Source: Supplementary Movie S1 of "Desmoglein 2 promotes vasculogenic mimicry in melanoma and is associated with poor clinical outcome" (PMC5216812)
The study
The authors examine DSG2, a cadherin-family surface protein, in melanoma tissue and cell lines, and use siRNA knockdown to test what it does in melanoma cell behaviour in culture.

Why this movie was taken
It is the control of a pair. CHL-1 human melanoma cells, a line that expresses DSG2, were transfected with non-targeting control siRNA, seeded 48 h later on Matrigel (a basement-membrane gel) and filmed from within 15 min of seeding; the partner movie shows CHL-1 cells given DSG2 siRNA. Single greyscale panel that looks like transmitted light, with no fluorescent marker visible. One image about every 5 min on a CV1000 system, 60 frames; the printed clock (hours, minutes, seconds) runs from 00:00:00 to 04:55:25. The focal plane was shifted during recording, so changes in focus are partly technical. No scale bar is given.

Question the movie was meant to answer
How do control melanoma cells move, change shape and arrange themselves relative to one another on Matrigel over about 5 h, as a baseline for the knockdown?

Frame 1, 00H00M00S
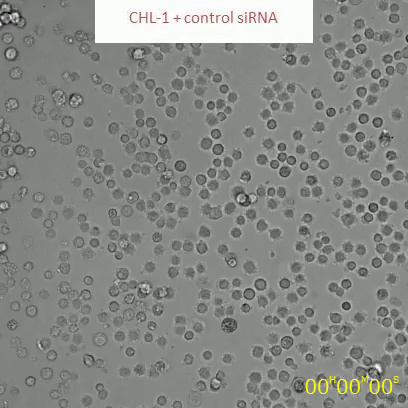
These are human melanoma cells meeting a basement-membrane gel, a layer rich in laminin and collagen IV. In other work, cells on Matrigel bind it through integrins, extend actin-driven protrusions, and pull on the soft gel as they spread. Aggressive melanoma lines can then line up into cords and vessel-like networks, a behaviour called vasculogenic mimicry. That requires cells to find and hold one another as well as grip the matrix, and cadherins such as DSG2 are candidates for the holding. The control siRNA should leave DSG2 in place, so this population sets the baseline for the knockdown, although the protein itself is not visible here.

At the start, the cells are still in their just-seeded state: nearly all are round, unpolarised and separately outlined, scattered singly or in small loose groups with no cords between them. Many already bear short spikes around their whole margin, probably filopodia-like protrusions making first contact with the gel, while others remain smooth and have probably attached less. The neighbours that touch keep their round outlines, so these contacts may simply reflect where cells landed. Spikes are harder to judge on the left, where focus differs, so their apparent scarcity there need not mean slower attachment.

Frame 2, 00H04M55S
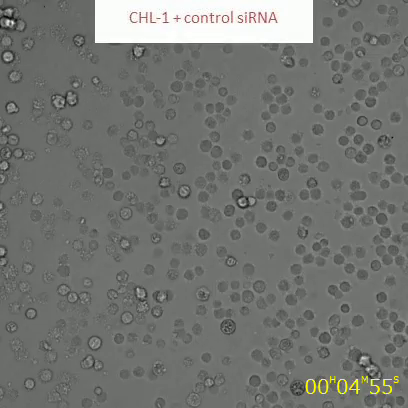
The melanoma cells are still in the contact phase. Nearly all remain round and separately outlined, and individual cells and small groups, including a touching trio in the lower right, keep the same neighbours and spacing apart from a slight drift shared by the whole field. No cell has clearly elongated or begun to migrate, and no cords have formed. Five minutes is probably too short for cells to build firm integrin adhesions, polarise their actin and generate traction on a soft gel.

The marginal spikes look shorter or fainter on many cells, but the focal plane has also shifted, so this cannot be read as protrusions retracting; the finger-like tips may simply lie out of focus. The grainy, broken outlines of cells on the left are likewise probably focal rather than a sign of blebbing or death. Touching cells still show no flattened, shared border, so there is no evidence yet that contact has matured into cadherin-based adhesion.

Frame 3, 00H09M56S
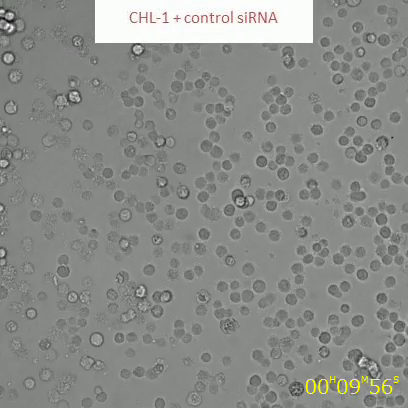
The melanoma cells are still settling and attaching, with no coordinated movement yet. Most keep their round shape and their neighbours, so they probably hold the gel well enough to stay in place but do not yet generate the polarised traction needed to spread or migrate.

The exceptions are local. A bright, rounded cell now overlaps the group in the upper centre where none was evident before; it probably settled from above or rolled in while loosely attached, rather than crawling there. Some of the pairings among bright cells on the left have also shifted slightly, as expected of cells not yet firmly anchored. One large, speckled cell below the centre has gone from a smooth margin to a lumpy one while its neighbours stay round. This could be surface blebbing, but a change in focal height could look similar.

Touching cells still form no cords, so their proximity is not yet evidence of DSG2-dependent adhesion.

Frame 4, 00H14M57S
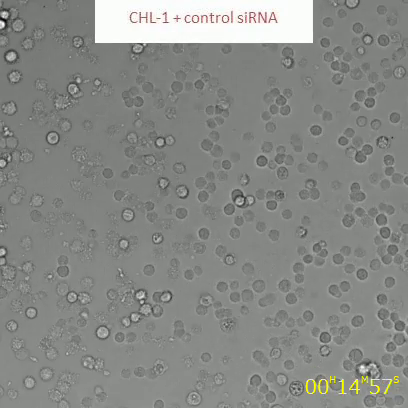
Most melanoma cells have still not polarised, and the right half shows the attached state best: the small clusters keep the same members and spacing, and their cells stay round. They probably grip the gel but pull too weakly to move or reshape one another. The overlapping group in the upper centre also persists, although staying together does not distinguish cell-cell adhesion from cells held separately by the matrix.

Further left, the cells are less settled. A few bright, round cells have shifted by up to about half a cell diameter in differing directions, so they are probably still weakly anchored. More cells there and in the left centre now have granular, ragged outlines where smooth discs lay before. This could be early irregular spreading, but the focal plane has changed, so it is not secure evidence.

The large speckled cell below the centre now looks less lumpy at its edge, which weakens the earlier suggestion of blebbing.

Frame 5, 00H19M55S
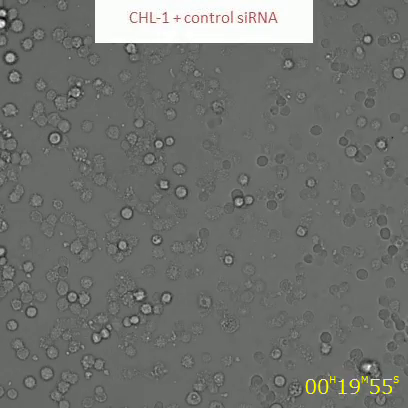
The melanoma cells are still attaching as rounded, unpolarised cells, and no directed migration or cord formation has begun. On the left, many cells that looked ragged now resolve as compact discs, several with short knobs or spikes around the margin. Those cells probably probe the gel in all directions, with no dominant front yet to pull them one way. Their reappearance as round cells argues against my earlier suggestion of irregular spreading there.

The granular, broken look has instead moved to the centre and right, where smooth cells faded together while many kept their positions. So widespread a switch fits a focal shift better than simultaneous blebbing or death.

Lower on the left, one large, bright, round cell has been replaced by two smaller, similar bodies pressed together. This is probably a cell completing mitosis, which needs little grip on the gel, although two cells meeting by chance is not excluded.

Small displacements among a few bright cells on the left suggest that some remain weakly anchored, whereas the bright pair in the upper centre stays together. Left-side groups are now easier to see, but since focus revealed them, they are not evidence of new DSG2-dependent aggregation.

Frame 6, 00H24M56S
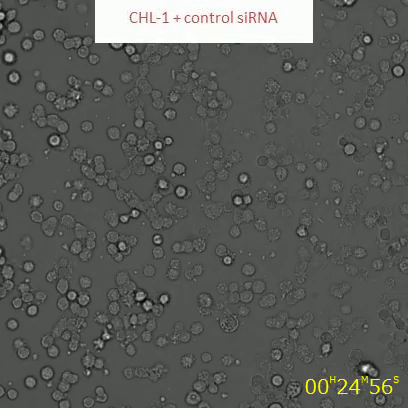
Most of these melanoma cells are still round, but some are now arranged in short, touching chains. As focus sharpens across the centre, the granular patches resolve into intact discs, supporting my view that blebbing or death was not widespread. Focus has also revealed these chains, so they need not be newly assembled. A diagonal band left of centre contains stretched cells with poorly separated outlines, perhaps early spreading along neighbours and gel. A lobed group on the left now has one smoother, triangular outline, hinting at tighter contact, although overlap remains possible. DSG2 cannot be assigned to either.

Just below the diagonal band, one large, bright, round cell has been replaced by two smaller bright cells with a narrow link between them. Ten minutes earlier a straight bar, probably the metaphase plate, crossed this cell, so it is most likely completing cytokinesis, although no DNA marker confirms it. The pair at lower left that appeared five minutes ago in place of one round cell has become jagged. Blebbing and new protrusions are expected of daughters leaving mitosis, so some cells are dividing before they have spread on the gel.

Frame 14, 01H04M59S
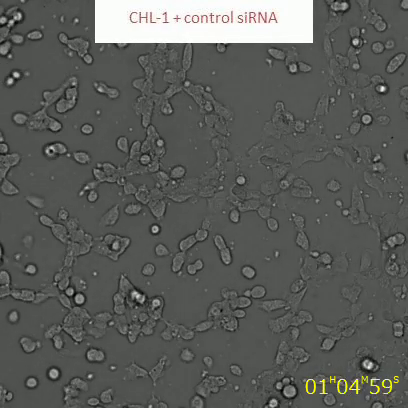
The melanoma cells have moved from attachment to active spreading and assembly. Many are now stretched or wedge-shaped, and formerly beaded groups have become branching cords with cell-poor gaps between them. The change was already clear by about 40 min, when cells in the upper-centre chain had elongated and tapered at their junctions. Integrin grip, polarised actin and myosin-driven pulling probably now work together. Some well-separated cells have also become spindle-shaped, so elongation does not require a neighbour, while others remain round.

On the upper left, two neighbouring clusters stayed apart until about 50 min, then became linked by a tapered cellular bridge by 60 min and remained joined. Such links suggest that cells hold under tension, as DSG2 could allow, but matrix anchorage could also contribute. A late focal shift exaggerates the flat, faint margins, not the new connections.

Division continues alongside assembly. The two bodies of the dividing pair stayed side by side through 55 min and now share one oval, lumpy outline, as expected of daughters flattening against each other, although incomplete separation is possible. In the central cluster, a newly rounded cell carries a straight bar across its middle, probably a metaphase plate.

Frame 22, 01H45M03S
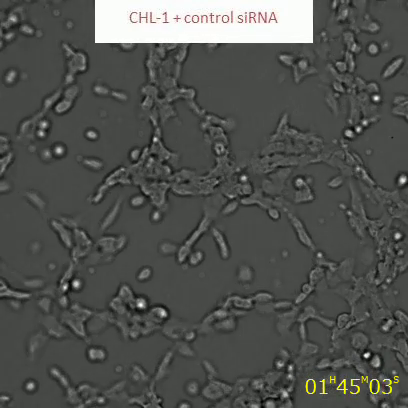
The melanoma cells are now consolidating their loose branches into a network, probably because actomyosin tension draws joined cells together while they stretch along the gel. Around the upper-centre gap, beaded chains have become denser cords with tapered junctions and fewer distinct cell outlines. Below it, a short chain lengthened into a smooth strand reaching the central cord, and the lower-centre cluster drew out into a chain by about 1 h 40 min. Sharper focus on the right exaggerates the emergence of cords there, but not these rearrangements.

The links are selective and under strain. On the left, one strand thinned progressively but held, while the side chain that had joined it separated by about 1 h 20 min and its remaining end became a tapered wedge. Network building therefore includes losing links as well as making them. DSG2 may help some contacts resist pulling, but matrix grip could do so too.

Cells also divide within the cords without breaking them. The barred cell in the central cluster became two bodies by about 1 h 25 min, and a cell in the bridged upper-left cluster rounded up by 1 h 10 min and became two by 1 h 45 min. Meanwhile isolated cells elongated into spindles while others stayed round, so matrix-driven polarisation continues without stable neighbour contact.

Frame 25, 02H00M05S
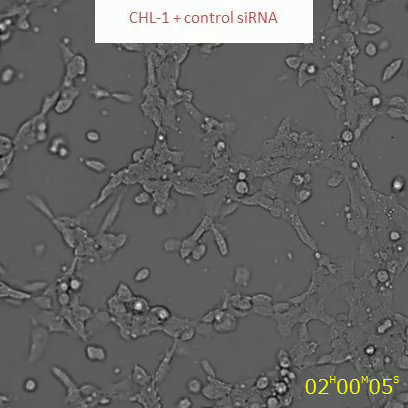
The melanoma cells are closing the network into loops, as cells at its open ends make contact and tension smooths the joined chains. Right of centre, a spindle-shaped cell stopped just short of a small bright cell at 1 h 45 min; by 1 h 50 min its tip met that cell and it stayed joined through 2 h. The beaded chain just below lengthened and straightened over the same period, so the two now form an almost continuous curved border around the central gap. That smooth inward curve suggests actomyosin tension carried from cell to cell, with contacts strong enough to bear it; DSG2 could contribute, but this movie cannot separate it from other cadherins or matrix grip.

On the left, two spindle cells now appear to converge on one cluster, though the focal shift at 2 h makes that timing uncertain. The same shift shows that the right side is partly a broad, flattened sheet rather than only the cords I described. Elsewhere the main branches held. Beside the upper-left cord, a free cell that had been round for about 45 min elongated at 1 h 55 min and is now two similar round bodies, probably daughters of a division.

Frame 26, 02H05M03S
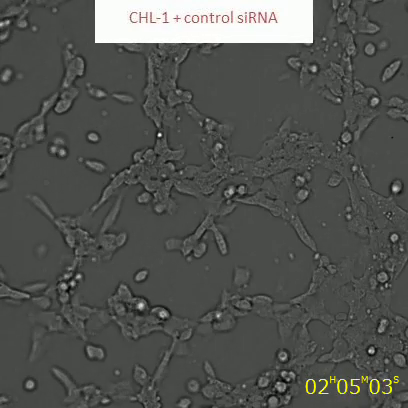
The melanoma network is holding under tension while rounded cells on it keep rearranging. The main cords and the curved border right of centre keep their connections, including the spindle tip that met its neighbour by 1 h 50 min. Just above that spindle, the joined cells form a smoother, more tapered strand, probably as actomyosin tension straightens them, though a slight focus change may hide some borders. The two spindles on the left still reach their shared cluster, which modestly strengthens the case for convergence there.

The rounded cells are more mobile. On the central cord, a large round cell and its smaller companion, one above the other at 2 h, now sit side by side, and the larger one looks lobed. They are probably weakly anchored and rolling or blebbing rather than crawling, although a lobed round cell could also be starting cytokinesis. On the left, bright round cells at a cord junction have given way to a cluster of small beads. Vigorous blebbing, division of the larger round cell or early fragmentation could each produce this, and one frame does not decide between them. The junction nevertheless holds, so its load probably runs through the flattened cells beneath.

Beside the upper-left cord, the two new bodies stay together and similar in size, which supports division there.

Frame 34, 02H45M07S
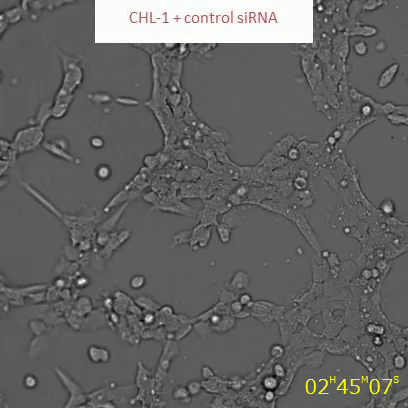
The melanoma network is condensing: actomyosin tension probably pulls joined cells into fewer, broader cords with taut edges. The two strands running down into the central hub have nearly closed the gap between them, leaving only a small slit, and their outer margins are smooth and curve inward. Below the hub, the forked side branch drew up toward the main cord, its long spindle cell shortening to a wedge mainly after 2 h 25 min. The sharper focus at 2 h 45 min accentuates these edges, but the merging and shortening had begun earlier.

Individual cells adjust in different ways. Two rounded cells under the hub stretched along its margin from about 2 h 20 min, suggesting recruitment from loosely attached to load-bearing cells. Beside the upper-left cord, the two probable daughters stretched end to end into a spindle from about 2 h 10 min, so cells can spread on the gel again soon after dividing. A nearby isolated oval cell rounded up by 2 h 40 min, through lost grip or mitotic entry.

The spindle tip on the curved border stays joined, so that contact has lasted almost an hour under apparent tension; DSG2's share remains unknown.

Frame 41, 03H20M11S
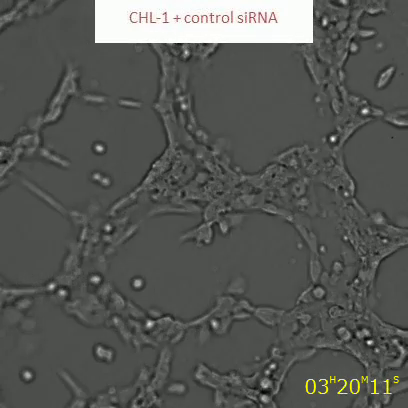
The melanoma cells are turning loose joins into taut, continuous loop borders, probably because actomyosin tension pulls cells into line along the network's load paths. Left of the large central gap, the ragged cluster between hub and lower cord narrowed into a more continuous strand, mainly after 3 h. Under the hub, a wedge-shaped cell stretched into a thin spindle along the gap's edge by 3 h 10 min. On the opposite side, the curved border persists as a chain of elongated cells. Softer focus blurs cell borders, but these rearrangements developed over several frames.

Two isolated spindles on the upper left remain lined up between a cluster and a cord, with gaps still visible. Strain in the gel may be orienting them before any cadherin contact forms; in airway smooth muscle cells on Matrigel with collagen, loss of N-cadherin spared attraction at a distance but blocked stable joining (PMC9424768).

Nearby, the isolated cell that rounded up before 2 h 40 min became two similar round bodies by 3 h 10 min. About half an hour of rounding followed by an equal split makes mitosis the likely reason, rather than lost grip. On the sheet to the lower right, another cell rounded up from about 3 h and has now also become two.

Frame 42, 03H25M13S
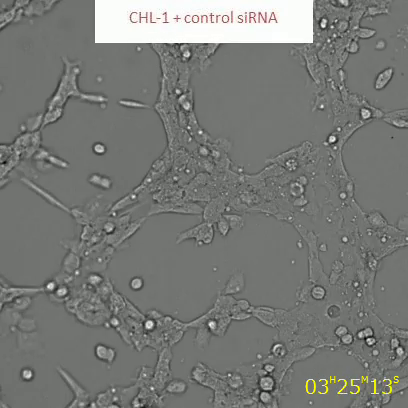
The melanoma network is holding its shape, with the main cords, loop borders and gaps almost unchanged over these five minutes. Tension and adhesion are probably close to balanced. Sharper focus shows that the central hub is largely a flattened sheet of spread cells, with rounded cells on or within it. The curved border on its right now looks more like the edge of this sheet than the separate chain of elongated cells I described.

On the upper left, one aligned spindle appears continuous with its cluster, and the other's tip reaches, or nearly reaches, a small outward point on the cord. The gap between the two spindles remains. That point could mark local pulling, through early contact or strained gel, but focus may have revealed the fine tips.

The solitary pair nearby now shows two similar, intact bodies pressed together and slightly elongated, as expected of daughters starting to respread. Since they came from one cell, chance pairing can be set aside, and fragmentation is unlikely. On the sheet, the other new pair also stays equal and intact, and a round cell on the sheet's edge shows a straight bar across its middle, like a metaphase plate.

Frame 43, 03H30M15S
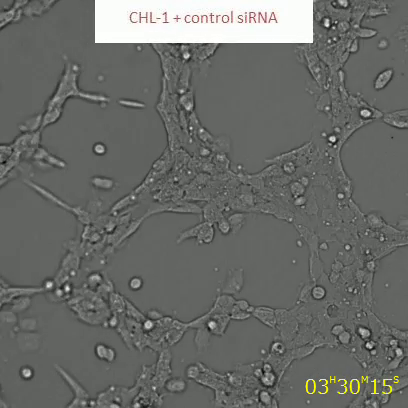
The melanoma network is still near mechanical balance, with small local adjustments. At the upper left of the large central gap, the spindle under the hub and the strand descending beside it now form a smoother, nearly continuous arc. Tension is probably aligning them along one load path, though slight focus change may help hide their junction. The main cords and sheet otherwise hold.

On the upper left, the isolated spindle's tip has drawn back from the cord, leaving a clearer gap. Any contact there was therefore brief or incomplete, whereas the other spindle stays continuous with its cluster.

The solitary pair nearby has lengthened and smoothed into one outline, and the notch between its two bodies is hard to see. Daughters respreading against each other would look like this, so division remains the best reading. On the sheet's edge, the round cell keeps a straight bar across its middle in both frames, probably a metaphase plate, since another cell on the sheet rounded up and split within the last half hour; without a DNA marker this stays an inference.

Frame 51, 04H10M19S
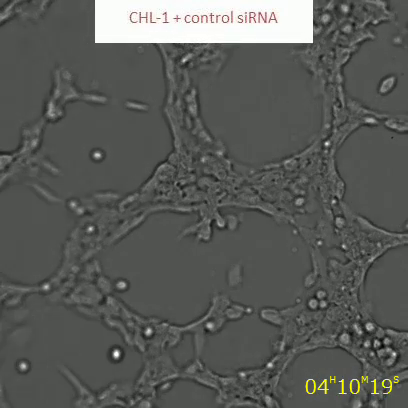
The melanoma network is still remodelling under tension, so the balance I described was local and short-lived. Along the upper rim of the sheet, cells gave up their ragged edge for a smooth inward arc, and the left loop's outer border also became more evenly curved, as expected if actomyosin contraction is taken up through joined cells. Softer focus hides some cell borders but cannot explain the new outlines.

Links changed in both directions. The lower branch met the neighbouring cord by 3 h 45 min and stayed joined. By then, the lower cord had parted from the sheet, leaving a blunt-ended cell and opening the loop. The solitary daughter pair drew down to a cord and flattened along it, suggesting that a division added cells to the network.

Two more divisions put individual contacts at risk. On the left, the cell at the far end of a long spindle rounded up by 3 h 50 min, loosening that link, and became two beads by 4 h 05 min. On the sheet's edge, the barred cell split into two bodies by 4 h. The third body now beside them is a neighbour that was elongated at 3 h 55 min and has since rounded up, so this cluster fits an ordinary division. In other cells, mitosis weakens grip on matrix but strengthens adhesion to neighbours (PMC10104879).

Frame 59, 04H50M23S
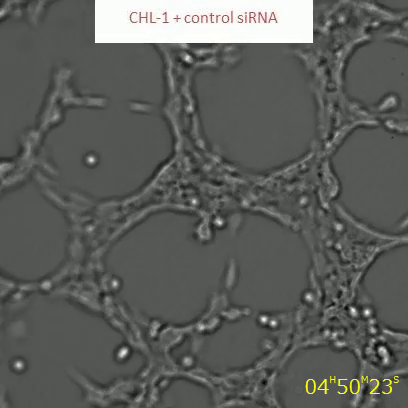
The melanoma network is still contracting into smoother-edged loops, probably because actomyosin tension draws cells inward wherever adhesion can carry the load. The ragged fan below the hub pulled back into a compact knob by about 4 h 35 min. Defocus thickens the margins, but does not explain that retraction.

The left loop regained its link: the two beads flattened from about 4 h 25 min into a strand joined to the spindle, so probable daughters respread and restored the contact their mother had loosened. In the central gap, an isolated oval cell stretched into a spindle with its tip near the lower cord, and another in the upper right moved toward a cord, perhaps guided by strained gel.

At the parted lower link, the blunt-ended cell shortened by 4 h 30 min, rounded up by 4 h 35 min and became two similar bright bodies by 4 h 45 min, while the sheet edge drew back. This resembles the divisions elsewhere in the network, although no bar was seen and detachment with fragmentation is not excluded. On the sheet's edge, the two daughters dimmed from about 4 h 15 min and faded into the sheet by 4 h 30 min, probably by respreading, while the rounded neighbour remains. A solitary cell on the lower left also became two bodies at 4 h 20 min, probably by division.

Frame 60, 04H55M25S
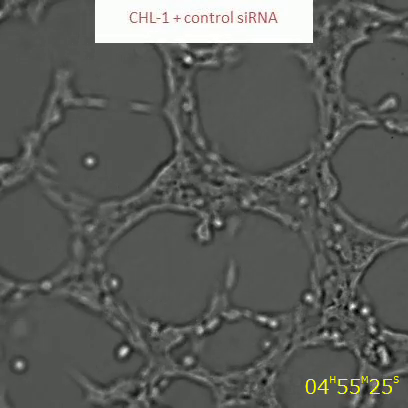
The melanoma network is nearly static over these last five minutes, except at the broken lower link, where the cells appear to be reconnecting. Of the two bright bodies there, the one nearer the lower cord stretched from a round shape into an oval pointing at the cord's tip and almost closed the gap, while its partner stayed in place. One-sided extension from a fixed neighbour suggests actin-driven protrusion by a living cell rather than drift. Whether membranes touch is unresolved, and DSG2's role cannot be judged here.

This makes fragmentation less likely and fits a daughter cell respreading after division. In other cells, daughters respread along retraction fibres into the space their mother had occupied (PMC7614879); here that would carry the cell back toward the lost contact, as happened earlier on the left loop.

Elsewhere the smooth loop borders held, the upper-left spindles stayed aligned but separate, and the spindle in the central gap barely moved. The control baseline is therefore a tensed, largely connected network whose individual links still break and repair.

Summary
Melanoma cells on a basement-membrane gel can build a network by gripping matrix, spreading, holding neighbours and pulling. Integrins, cadherins and actomyosin probably supply these functions, but none is visible here. For about 25 min the cells stayed mostly round, with marginal spikes and no cords; focus shifts, made to follow cells moving into the gel, complicate this period. By about 40 min they were elongating and tapering at contacts, and by 1 h 05 min branching cords surrounded cell-poor gaps. Between 1 h 45 min and 2 h, ends met and strands straightened into loop borders, while part of the population formed a flattened sheet. From 2 h to 3 h 25 min, strands merged and ragged margins became smoother. By 4 h 55 min, broad junctions and cords enclosed large gaps with smooth, inward-curving cell borders, as expected if joined cells carry tension. The network stayed dynamic: some links broke and re-formed, and some cells stayed round and isolated. Cells also divided throughout: at least nine rounded cells became two similar bodies, several after showing a metaphase-like bar, and some daughters respread into cords. No DNA marker confirms these divisions.

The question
Control CHL-1 cells attach, elongate, join into cords by about 1 h, close loops by about 2 h, then consolidate them through 5 h. Movement is largely collective rearrangement; isolated cells also become spindles, so changing shape does not require stable neighbour contact. The movie answers the baseline question clearly for overall arrangement: compare 0 h and 20 min with 2 h, 3 h 25 min and 4 h 55 min. It answers individual motility and contact stability only partly, because of focus shifts, overlap and five-minute sampling. It does not show DSG2's role. In the single partner movie, knockdown cells form mainly a broad sheet with few loops by 4 h 55 min, but one pair cannot establish the effect; replicates and measured knockdown are needed.

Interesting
1. Two spindles on the upper left remained aligned between a cluster and a cord, clearly at 3 h 25 min and 4 h 55 min, with the gap between them still open. Strained gel may guide cells before contact; in smooth muscle cells, attraction at a distance needed integrin β1 and actomyosin but stable joining needed N-cadherin (PMC9424768). Alignment is clear, its cause uncertain. Bead-based traction mapping, gel stiffening and myosin inhibition would test this.

2. Division may both loosen and repair links. On the left, a contact cell rounded up by 3 h 50 min, became two by 4 h 05 min and flattened back into the border. At the lower link, parted by 3 h 45 min for another reason, a cell later became two bodies, one extending across most of the gap at 4 h 55 min, though contact is unproven. Mitotic cells elsewhere grip matrix less but neighbours more (PMC10104879). I am fairly confident of the left event, moderately of the lower one; DNA, membrane and junction reporters, with laser cutting of single links, would test whether repair needs DSG2.

3. Some round cells stayed alone in gaps for hours, including one on the lower left from 2 h to the end, while others spread, divided or joined cords. They may differ in viability, integrin engagement or cell-cycle stage. Persistence is fairly certain, the cause unknown; viability, integrin and cell-cycle reporters with single-cell tracking would separate these.

